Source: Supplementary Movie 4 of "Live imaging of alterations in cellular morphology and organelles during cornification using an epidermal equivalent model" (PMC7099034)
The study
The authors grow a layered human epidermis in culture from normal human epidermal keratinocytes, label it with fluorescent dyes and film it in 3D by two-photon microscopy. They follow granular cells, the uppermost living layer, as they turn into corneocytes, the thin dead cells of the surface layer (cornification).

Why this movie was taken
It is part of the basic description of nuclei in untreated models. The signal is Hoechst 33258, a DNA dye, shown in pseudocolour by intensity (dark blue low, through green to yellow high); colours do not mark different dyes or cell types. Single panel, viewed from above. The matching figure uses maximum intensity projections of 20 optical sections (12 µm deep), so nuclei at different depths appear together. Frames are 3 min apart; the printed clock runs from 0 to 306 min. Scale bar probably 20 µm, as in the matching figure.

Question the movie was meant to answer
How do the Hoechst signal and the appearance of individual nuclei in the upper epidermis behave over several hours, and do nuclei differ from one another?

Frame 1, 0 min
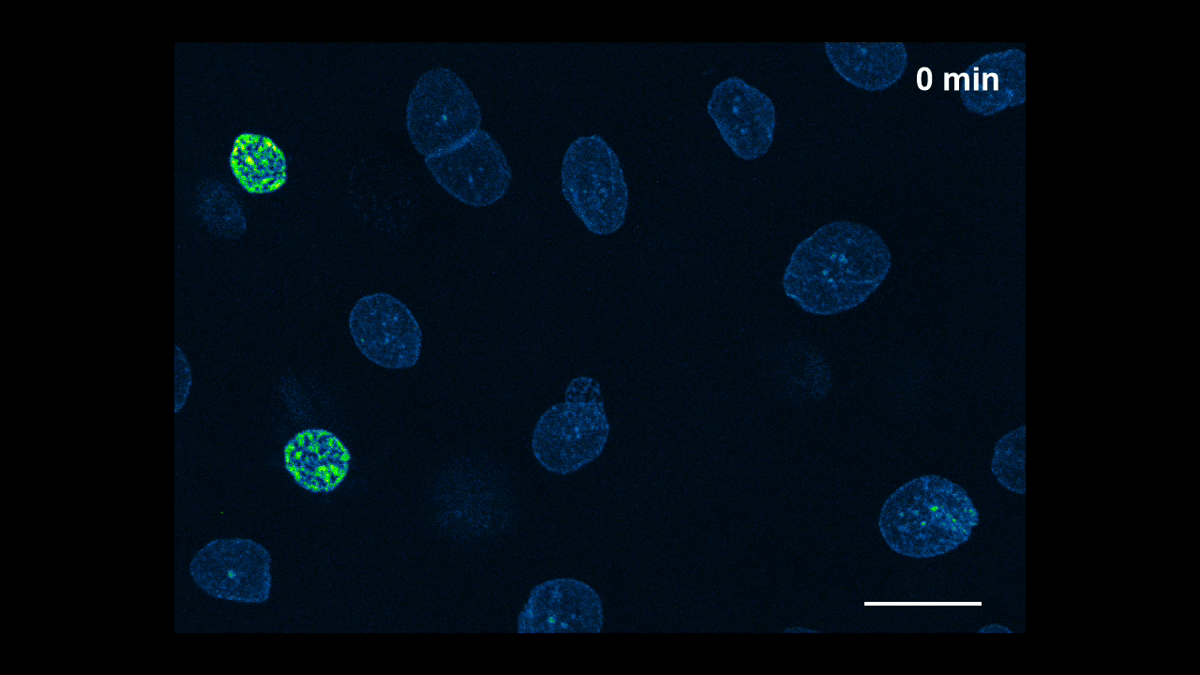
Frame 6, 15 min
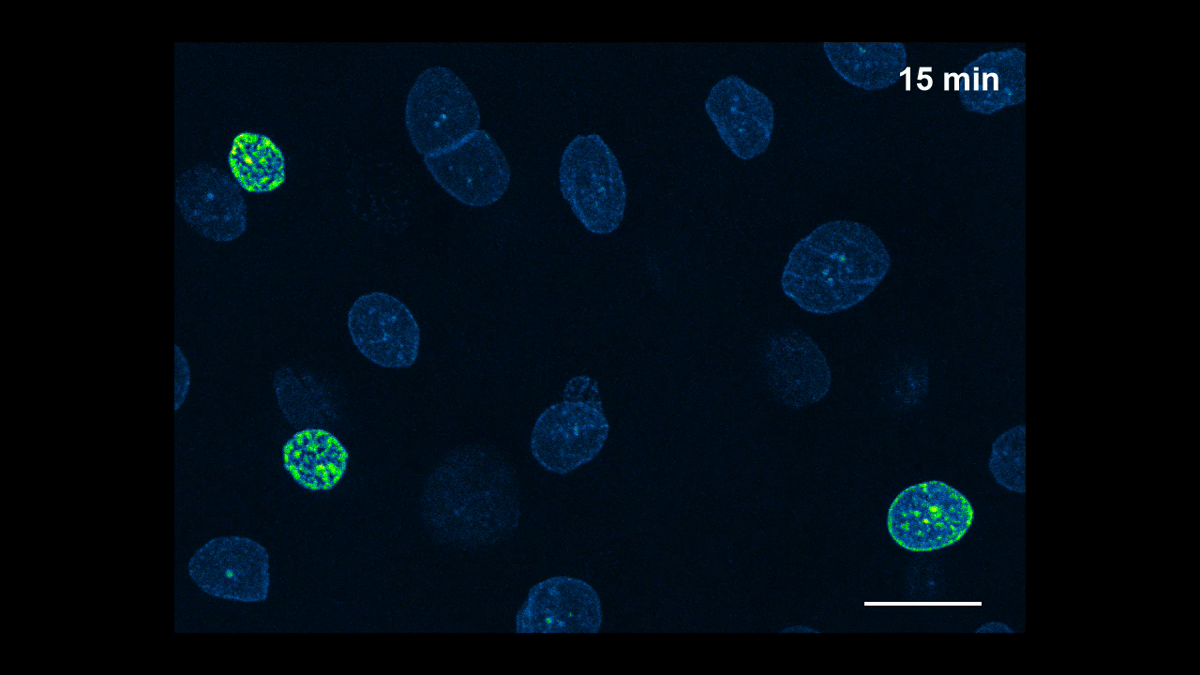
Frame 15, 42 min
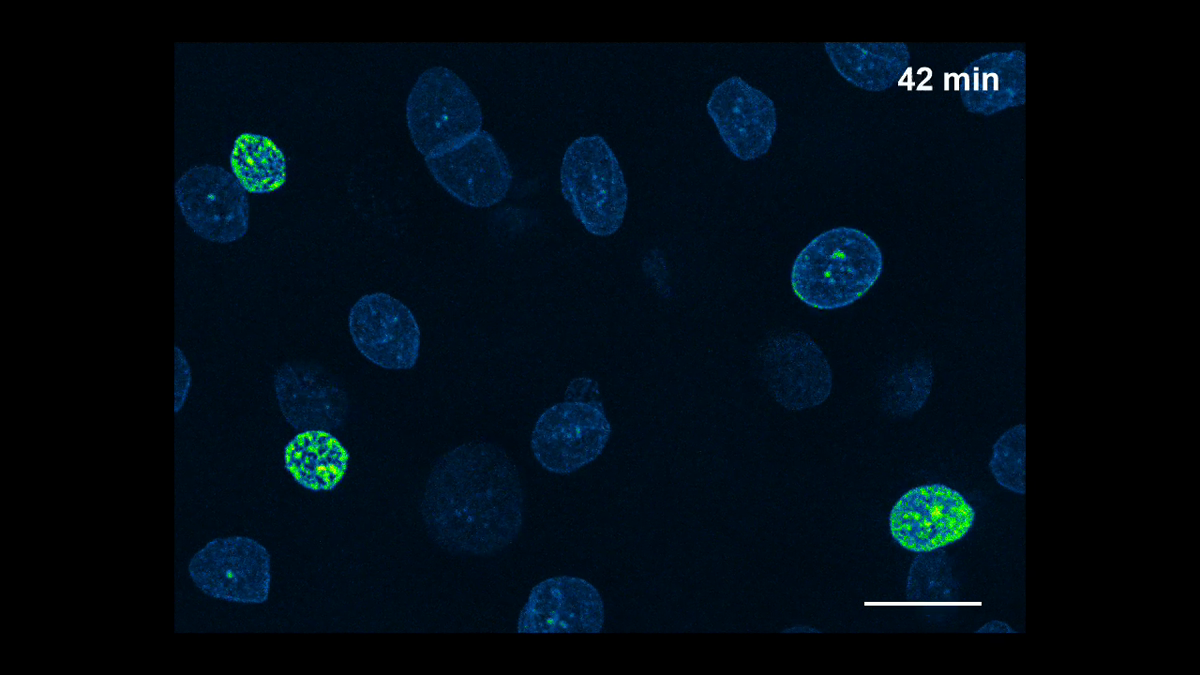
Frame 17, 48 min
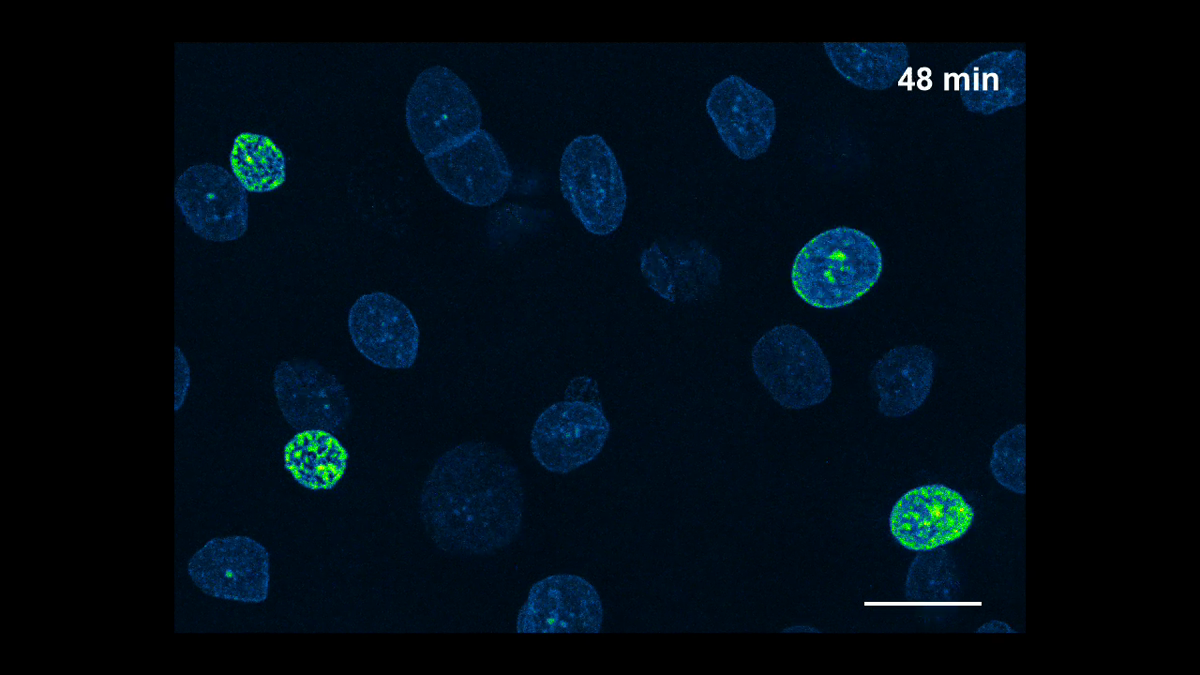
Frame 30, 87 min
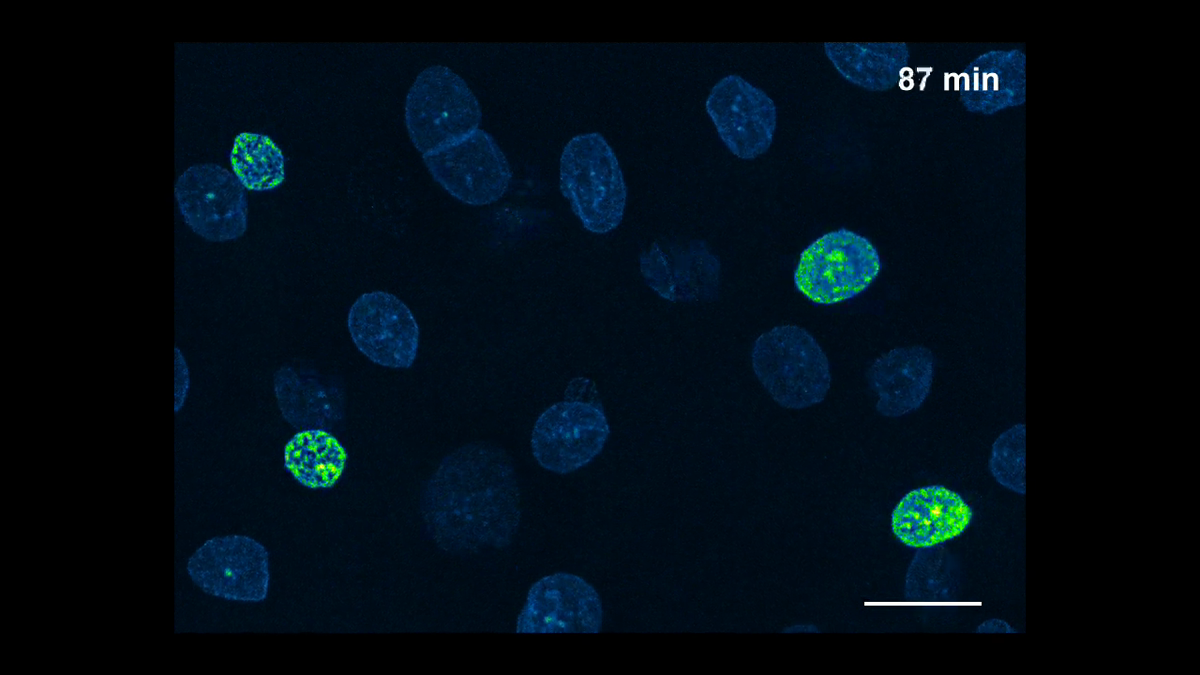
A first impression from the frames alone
Area loss and loss of creases precede most of the Hoechst rise. Seen: in both fully imaged nuclei the outline draws in by about a fifth and wrinkles vanish within a few frames, and most brightening follows. Later brightening happens without comparable shrinkage. Simple deflation should deepen wrinkles, so the nucleus probably rounds up or its envelope is put under tension. Inference: a mechanical or osmotic change (release from a flattening cytoskeleton, or water and ion flux) may come upstream of chromatin compaction and dye entry. The order is less secure in the two edge-cut nuclei.

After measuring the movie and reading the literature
Dying skin-cell nuclei round up before turning bright
As a living skin cell turns into a dead surface cell, its nucleus first narrows, smooths out and thickens within about 10 minutes, and most of the DNA-dye brightening follows; the source paper already reports most of this.

What cannot be tested comes first. The movie has no lamin, actin, calcium or water readout, 3-min steps and a flattened projection, so the cause the reader proposes is untested.

The observation itself is real in 2 of 2 whole nuclei. Area falls by about 23-25% in 9-12 min. When it has fallen 13-15%, only 7-9% of the first Hoechst step has occurred; when contraction is nearly complete, 26-37% has. The rest comes at nearly constant area. A line-filter crease index falls in the same frames to the level of two control nuclei, which do not change. The lead is short, one to two frames, and later slow brightening does go with shrinkage, to under half the starting area. The two edge-cut nuclei cannot be timed.

Side views in other movies explain the first area loss. Nuclear height rises before brightening in 4 of 4 nuclei measured (Movies 2, 5, and both halves of Movie 11). Area falls before most interior brightening in 5 of 7 nuclei measured across all movies; in siNC and Movie 6 area is within noise. So the nucleus rounds up, which supports that part of the reader's interpretation, and tilt or display artefacts are unlikely.

The mechanical or osmotic part is only a lead. Area times height rises about 15-35% in 3 untreated or control nuclei, hinting at slight swelling. In the filaggrin-knockdown nucleus the rise is only about 12%, and then area keeps falling at constant height, so the volume proxy drops about 20% below baseline before the interior brightens. That speaks against pure rounding or sustained swelling in that cell. In cultured epithelial lines, actin loss or trypsin makes rounding nuclei more wrinkled (PMC13650492), against cytoskeletal release as the only cause; but the cells differ, and creases and height were not measured in the same nucleus here. The dip of the cell dye during expansion (Fig 2f) fits dilution without proving it.

Most of this is in the source paper: text on z expansion, xy shrinkage and Hoechst increase, Fig 1c,d,g,h, Fig 2d, the Fig 6 scheme with a narrow tall nucleus, Supplementary Figs 5 and 6. Left over are the crease loss and the measured short lead. Live nuclear shrinkage before nuclear destruction is also known in rat keratinocytes (PMC8184862). A small extension, scored low.

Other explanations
1) Tilt of a rigid nucleus. Against: N1 and N2 shrink on both axes with eccentricity 0.57-0.62; Movies 2 and 5 thicken without visible tilt. About 0.03.
2) Compaction or volume loss first. Against as the start: height rises in 4 of 4; the MIP integral is flat during most area loss (N1 246, 241, 247, 249; N2 207, 214, 210). For, in the later part of contraction: siFLG above. About 0.1 as the starter.
3) Display, threshold or focus artefact. Against: two thresholds, stable controls, other movies. About 0.02.
4) Cytoskeletal release, suggested by the authors as actin collapse. For: vesicles stop just before. Against as the sole cause: rounding by latrunculin or trypsin adds wrinkles in cultured epithelial lines (PMC13650492), here they vanish (2 of 2). Different cells; no actin or lamin label here. About 0.35.
5) Osmotic or ionic swelling. For: the volume proxy; the CTG dip during expansion that partly recovers (Fig 2f) fits dilution, but also thickness or focus effects. About 0.4.
6) Dye entry as the source of later brightening: the MIP integral nearly triples, but is not total dye. Cannot tell.

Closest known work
Nearest: PMC7099034 (source, opened). Same cells; z expansion, xy shrinkage, then flattening with Hoechst increase. Left as new: crease loss in 2 of 2 nuclei and the measured 3-6 min lead.
PMC8184862 (opened by passages): live rat keratinocyte nuclei shrink within 40 min before destruction (68.5% volume fall), actomyosin dependent; 15-20 min sampling, no swelling phase in passages read.
PMC9102150 (opened by passages): bulk water rises about 1 h before membrane disruption in isolated mouse SG1 cells, but thickness hardly changes, which speaks against a direct match.
PMC5919969 (opened by passages): calcium transient before morphological change; no nuclear area result in passages read.
PMC13650492 (opened by passages): rounding nuclei lose area, gain height and gain wrinkles, the opposite wrinkle outcome.
PMC10744242 and PMC12910434: search hits only.

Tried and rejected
Tests that cannot be run: sub-minute timing, true 3D volume, lamin, actin or calcium readout, osmotic or actomyosin perturbation. Failed or weak: siNC area swings 2560-3355 px before the event, larger than its final loss; its sharp rise begins at frame 18 with only 2 frames of lower area. Movie 6 segmentation is unreliable (3261-5082 px, frames 6-16); only rim-before-interior shows (rim 41 to 68, interior 17 to 30, frames 12-16). siFLG height in a check used a clipped box and is discarded for a check. Movie 2 and siFLG late signal fluctuates. Edge-cut nuclei: segmentation jumps. Movie 3 is saturated and has the same clock as Movie 2; it shows a smaller, rimmed nucleus at 45 min, filled by 57 min.

